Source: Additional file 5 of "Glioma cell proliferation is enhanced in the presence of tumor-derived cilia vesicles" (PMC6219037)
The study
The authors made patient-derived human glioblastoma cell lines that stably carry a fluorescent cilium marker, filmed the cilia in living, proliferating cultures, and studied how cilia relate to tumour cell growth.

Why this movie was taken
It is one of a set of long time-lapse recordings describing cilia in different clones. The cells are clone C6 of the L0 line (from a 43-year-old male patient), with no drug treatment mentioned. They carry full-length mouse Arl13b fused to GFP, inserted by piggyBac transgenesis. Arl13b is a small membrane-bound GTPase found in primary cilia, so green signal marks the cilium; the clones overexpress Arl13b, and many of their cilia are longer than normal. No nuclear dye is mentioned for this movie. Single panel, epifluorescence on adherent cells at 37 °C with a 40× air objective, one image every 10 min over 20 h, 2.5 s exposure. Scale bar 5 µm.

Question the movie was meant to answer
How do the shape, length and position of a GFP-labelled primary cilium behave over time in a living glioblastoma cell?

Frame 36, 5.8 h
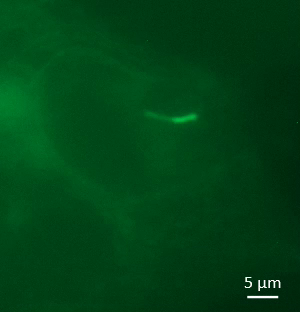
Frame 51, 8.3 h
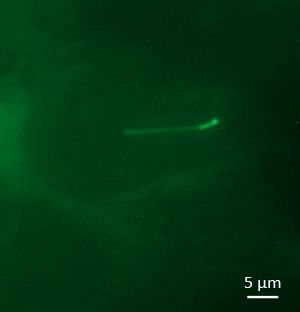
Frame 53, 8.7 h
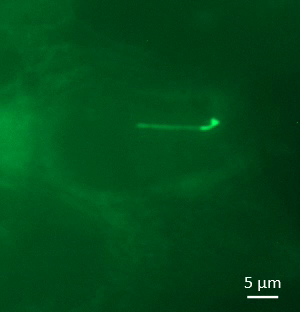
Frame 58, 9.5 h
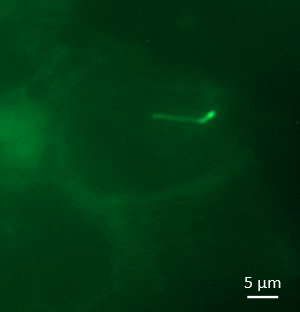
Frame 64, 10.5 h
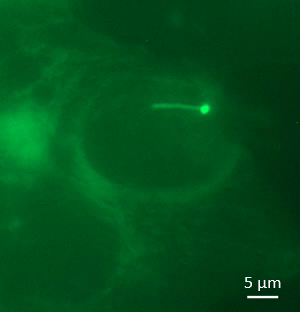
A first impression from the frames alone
A sharp, lasting step in Arl13b density divides the ciliary membrane. Frames: from 5.0 h a bright segment 3-5 µm long meets a dimmer shaft abruptly. By the earlier notes the bright part has about three to four times the signal per length. The dim part grows from about 4.5 to 12 µm while the bright part hardly changes until 7.5 h, and the later knob forms from the bright part. Inference: a diffusible membrane protein would be expected to even out, so a barrier, a different membrane composition, a swollen distal zone or folded membrane must hold the step. The segment may mark in advance where the tip will be excised.

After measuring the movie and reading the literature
Bright end zone of cilium becomes shed knob
In one filmed tumour-cell cilium, the outer 3-5 µm carried about three and a half times more of the membrane-linked protein Arl13b than the rest for over four hours, with a very sharp border, and this zone then shrank into the knob that the cilium shed.

What could not be tested comes first. One marker and widefield optics cannot show what holds the step: no second membrane marker, no bleaching, no axoneme marker. The full sequence is seen in one cilium, 1 of 6 movies.

A primary cilium is wrapped in one continuous membrane, and Arl13b sits on it. If Arl13b moved freely, its density should even out. In this glioma cell it does not. From 5.0 to 9.5 h the outer 3-5 µm carries 3.5 ± 0.5 times more light per length than the shaft, above twofold in 27 of 27 fitted frames. The border is about as sharp as the end of the cilium and does not broaden with time. The shaft grows from 4.5 to nearly 14 µm and shrinks again. After 8 h the bright part shortens; by 10 h it is a round knob, which parts from the shaft at about 13.2-13.7 h, as Fig. 3a shows.

Two simple accounts are unlikely, by inference. Worm ARL-13 recovers with a half-time of 124 s; similar mobility would blur the edge by micrometres between frames. Swelling at constant density would look 0.9-1.3 µm wide, but the rod is only 0.03 µm wider than the shaft. Unfolding does not pay for shaft growth, because bright light does not fall as the shaft lengthens. A stable fold remains possible: a clump becomes a rod between frames 30 and 31.

Some measurements go against a tidy story. Knob light is 7-11 µm-equivalents before release and 5-7 around release, against about 17 in the rod. Aperture, focus and clipping explain part of this, but conservation is not shown. In file 9 the body also loses light (8.4 to 5.4); in file 6 it does not. In file 9 a dim tip extends beyond the body in 6 of 63 frames, so the body is not always terminal.

A looser sequence, bright elongated body to knob to release, occurs in files 9 and 6, so 3 of 6 movies in all. Files 7, 10 and 13 give no clear lasting step.

The source paper describes enlarged tips, excision and vesicles without acetylated tubulin, but in what I read not this earlier rod. The nearest known results besides it are a bounded, proximal Arl13b zone and PIP2-driven swelling then fission.

Verdict: the step is real in this cilium. It is best read as an early stage of the body to be shed; density, folding or a barrier cannot be told apart, and Arl13b overexpression may contribute.

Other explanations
(a) Folded or coiled distal cilium (about 30%; overlaps the best reading). For: ratio near 3 in frames 31-40, a clump in frames 28-30 that is a rod at frame 31, a dim tip that comes and goes in file 9. Against: bright light does not fall as the shaft grows (rho 0.35, p 0.08), and in file 9 body light is higher, not lower, when the tip is out (rho 0.45, confounded with time). A stable fold is not excluded.
(b) Simple bulge: unlikely at the rod stage by width; plausible for the knob.
(c) Diffusion barrier or lipid subdomain with truly higher density: about 30%, untested.
(d) Immobile axoneme-bound Arl13b: less likely; the zone compacts and leaves, and fixed images show Arl13b-bright tips or vesicles lacking acetylated tubulin. Not excluded here.
(e) Bright end is the base (about 5%): the authors label the knob the tip; in one fixed D4 cilium PCM1 marks the end opposite the knob. No base marker in this movie.
(f) Focus tilt, saturation or scaling (under 3%): near-equal widths on both sides, and the rod is unsaturated.
(g) Effect of Arl13b overexpression: likely contributes; no endogenous-level movie exists to test it.

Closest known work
Nearest: PMC6219037 (source, opened in part): same cilium, knob and excision; new here is only the earlier rod, its measured step and its shrinkage into the knob, in one cilium. PMC3854969 (opened, passages): ARL13B/ARL-13 confined to a proximal membrane subdomain in worm and some mammalian cilia, mobile by FRAP; here the zone is distal, in overexpressing cells, and shed. PMC8789910 (opened, passages): raised PIP2 gives swellings then tip fission in NIH3T3, and a PIP2 reporter extends about half way along the cilium; different marker and manipulation. PMC10571910 (opened, passages): ARL13B:GFP glioma cilia accumulate SMO at distal tips that look like they bud; no timed rod or step in the passages read. PMC6699714 (opened, passages): mainly whole-cilium shedding, sometimes a distal part. Seen only as search results: PMC8500422, PMC4518615.

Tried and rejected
Withdrawn: that the zone is shed 'with most of its content' (a check does not support it) and that its light is conserved through to the knob. Rejected: unfolding as the source of shaft growth; simple swelling of the rod; saturation, focus and scaling; a fixed-position barrier (the step sits 4-14 µm from the far end, and file 9 shows dim membrane on both sides). Failures: frame 33 fit; ridge tracing at frames 87 and 89; profile of file 6 frame 17 and file 7 frame 2; file 13 focal rings prevent a step test. The rod-versus-sphere area match (about 3.4 against 3.1 µm²) is arithmetic on assumed diameters and is no longer used as evidence.

